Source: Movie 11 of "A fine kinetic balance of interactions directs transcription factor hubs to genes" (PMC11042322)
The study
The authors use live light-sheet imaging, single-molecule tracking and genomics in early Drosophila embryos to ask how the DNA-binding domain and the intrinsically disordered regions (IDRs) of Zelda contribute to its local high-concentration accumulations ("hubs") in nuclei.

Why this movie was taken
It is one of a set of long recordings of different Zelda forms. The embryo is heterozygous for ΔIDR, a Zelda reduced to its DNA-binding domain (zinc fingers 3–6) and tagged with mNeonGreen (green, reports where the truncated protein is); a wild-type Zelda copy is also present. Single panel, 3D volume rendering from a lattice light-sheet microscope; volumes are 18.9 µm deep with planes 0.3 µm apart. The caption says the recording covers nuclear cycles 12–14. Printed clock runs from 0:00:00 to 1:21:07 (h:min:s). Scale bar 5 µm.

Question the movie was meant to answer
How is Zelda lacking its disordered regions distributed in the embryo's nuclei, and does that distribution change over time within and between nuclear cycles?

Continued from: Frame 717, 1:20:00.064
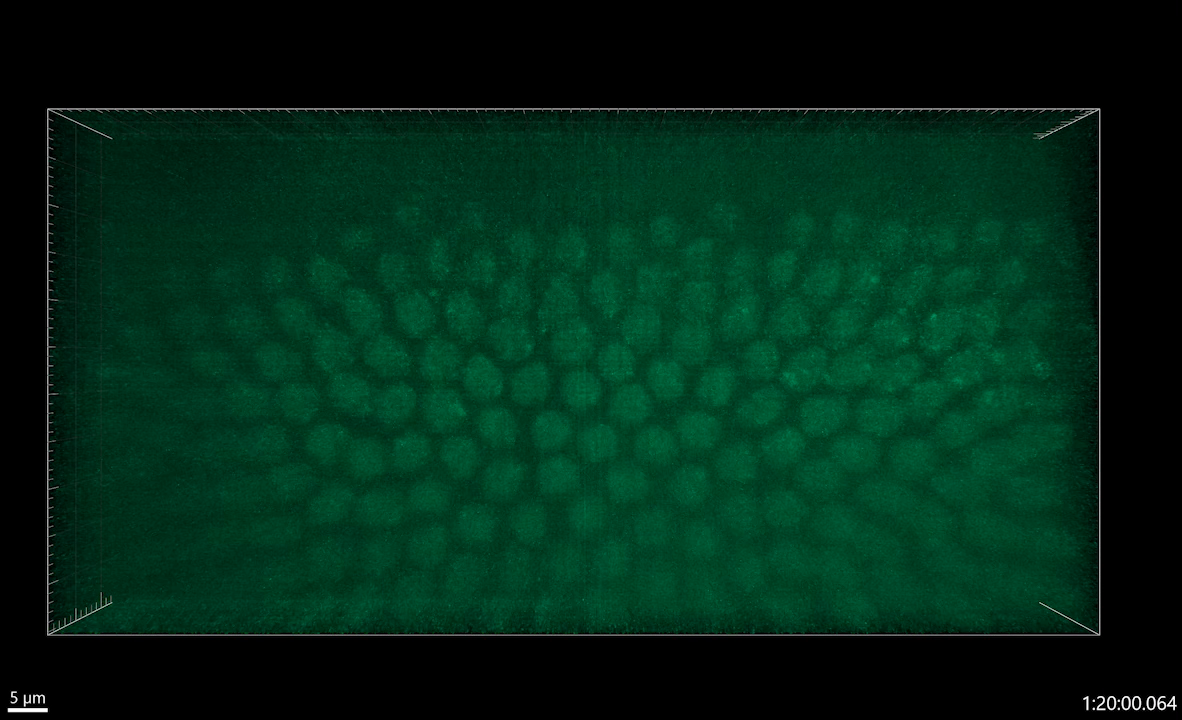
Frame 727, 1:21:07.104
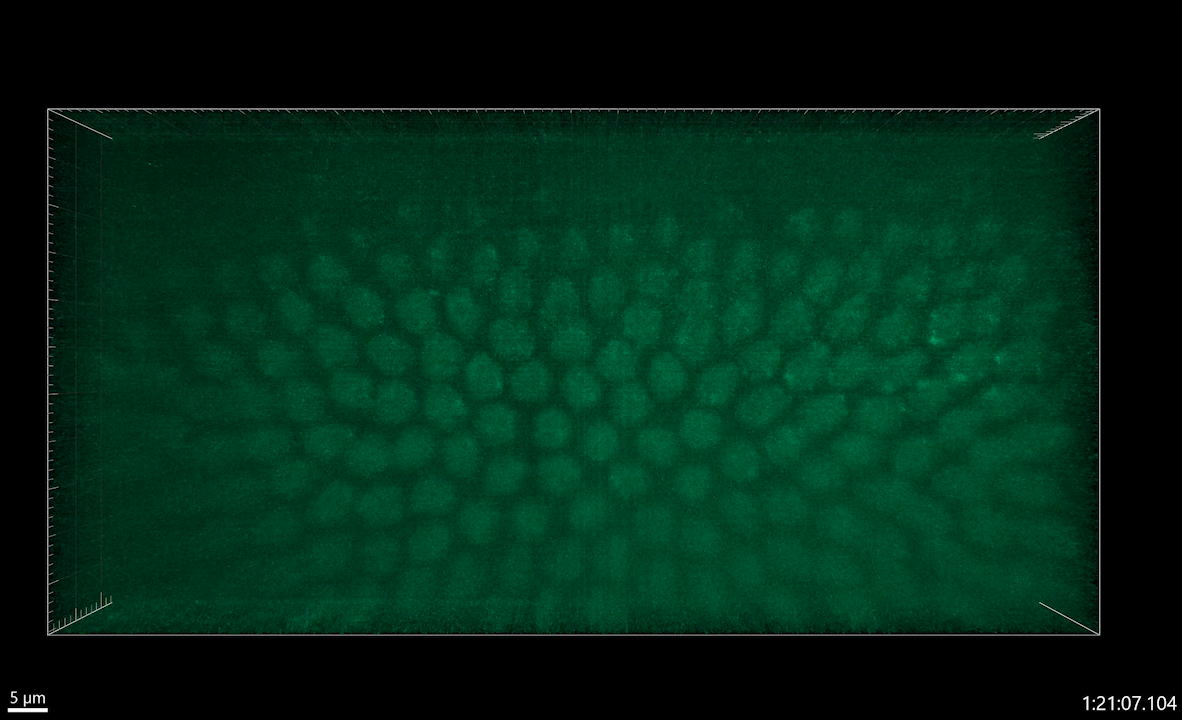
The embryo stays in its long interphase, and its nuclei still retain ΔIDR more than 35 minutes after re-entry. Over these 67 s no nucleus empties, size and neighbours hold, and positions shift by no more than about a micrometre. Import, export and chromatin binding are therefore probably still near balance, with no sign of a mitotic wave.

Most nuclei remain finely grained. Mid-field specks, some lying between nuclei, flash and are lost within tens of seconds. Toward one end, a brighter speck beside one nucleus reappears near the same place in most samples. It may be a granule at the nuclear border or a recurring cluster. It is too isolated, and too uncertain in location, to show that ΔIDR forms stable hubs.

Hubs lasting only seconds could fall between volumes, and the low nuclear contrast at this stage makes faint ones hard to tell from noise. Wild-type Zelda may also occupy shared sites or recruit the fragment. The near-even look of these late nuclei therefore cannot be assigned to the missing disordered regions.

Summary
ΔIDR cycles between nuclei and the shared cytoplasm as the syncytial embryo divides. Interphase nuclei concentrate it, probably by import plus retention on DNA. At mitosis they release it as their envelopes become permeable, then daughter nuclei reload it while swelling.

Three mitotic waves emptied the nuclei, at about 0:00:30–0:01:20, 0:13:30–0:15:30 and 0:38:10–0:39:40. The first ran at about 2–3 µm/s, the later two at about 1.2–1.4 µm/s, and the third crossed in the opposite direction to the others. Reloading began near 5:25, 19:15 and 44:40, generally in the order of loss. Nuclei lacked enrichment for about 4.5–5, 5–6 and 6 minutes in turn. The first interphase after a wave held protein for about 8–9 minutes and the second for about 19. The third showed no wave in over 35 minutes. Nuclear density rose from about 3 to 7.5, 12 and 27–30 per 1,000 µm². The last three values match cycles 12, 13 and 14 in the study's other recordings, so the movie starts late in cycle 11.

Each reloading followed a similar course: nuclei brightened and swelled, then signal and size approached a plateau, probably as import and export balanced. Nuclear signal is dimmer by the end; bleaching, depth and turnover cannot be separated. The large bright spheres, probably yolk, were indifferent to mitosis and were lost from view by about 29 minutes.

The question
The movie answers this partly. Distribution between nucleus and cytoplasm is clear: ΔIDR is nuclear in interphase (8:02, 22:20, 49:09), diffuse in mitosis (2:41, 16:05–18:46, 40:40–44:01), and not visibly concentrated on mitotic chromosomes. Within nuclei it is mostly finely grained early in each interphase. It changes within cycle 13: from about 27–29 minutes specks roughly double in number, and about three in ten reappear at the same place in the nucleus 13–53 s later, about twice chance. Some are probably real, short-lived accumulations. In cycle 14 specks are hard to separate from noise.

The absence of long-lasting hubs says little about the disordered regions, because full-length Zelda's hubs are also short-lived (PMC6307861). The study's side-by-side cycle 13 recording shows distinct foci in ΔIDR nuclei, at least as contrasted as those of full-length Zelda. The disordered regions are therefore probably not strictly required for ΔIDR to appear in foci when wild-type Zelda is present. Hubs lasting less than the 6.7 s between volumes, or small ones, could still be missed here.

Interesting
1. Late-interphase foci recur in many nuclei before the third wave. ΔIDR could be clustering through DNA binding alone on clustered sites, or joining hubs built by wild-type Zelda. Confidence that some foci are real is moderate, as noise and uneven illumination contribute; confidence in the cause is low. Imaging ΔIDR with wild-type Zelda depleted, or with a differently tagged wild-type copy, would test this.

2. Plateau diameter falls from 8.5–9 to 7.5–8 to about 5.5 µm. The last step would cut volume per nucleus more than twofold if nuclei were spheres, suggesting limited import factors or time. The size fall is fairly certain, but the cause is not. Three-dimensional segmentation with an envelope marker, and altered importin dosage, would test it.

3. Through cycle 14, peripheral nuclei stretch outward, their length-to-width ratio rising from about 1.2 at 49 minutes to about 1.4–1.45 after 70, while central ones stay rounder. In a perspective rendering, this fits apical–basal elongation during cellularization. Confidence is moderate, because cortical curvature or axial blur could mimic it. Orthogonal sections with a membrane marker would decide.

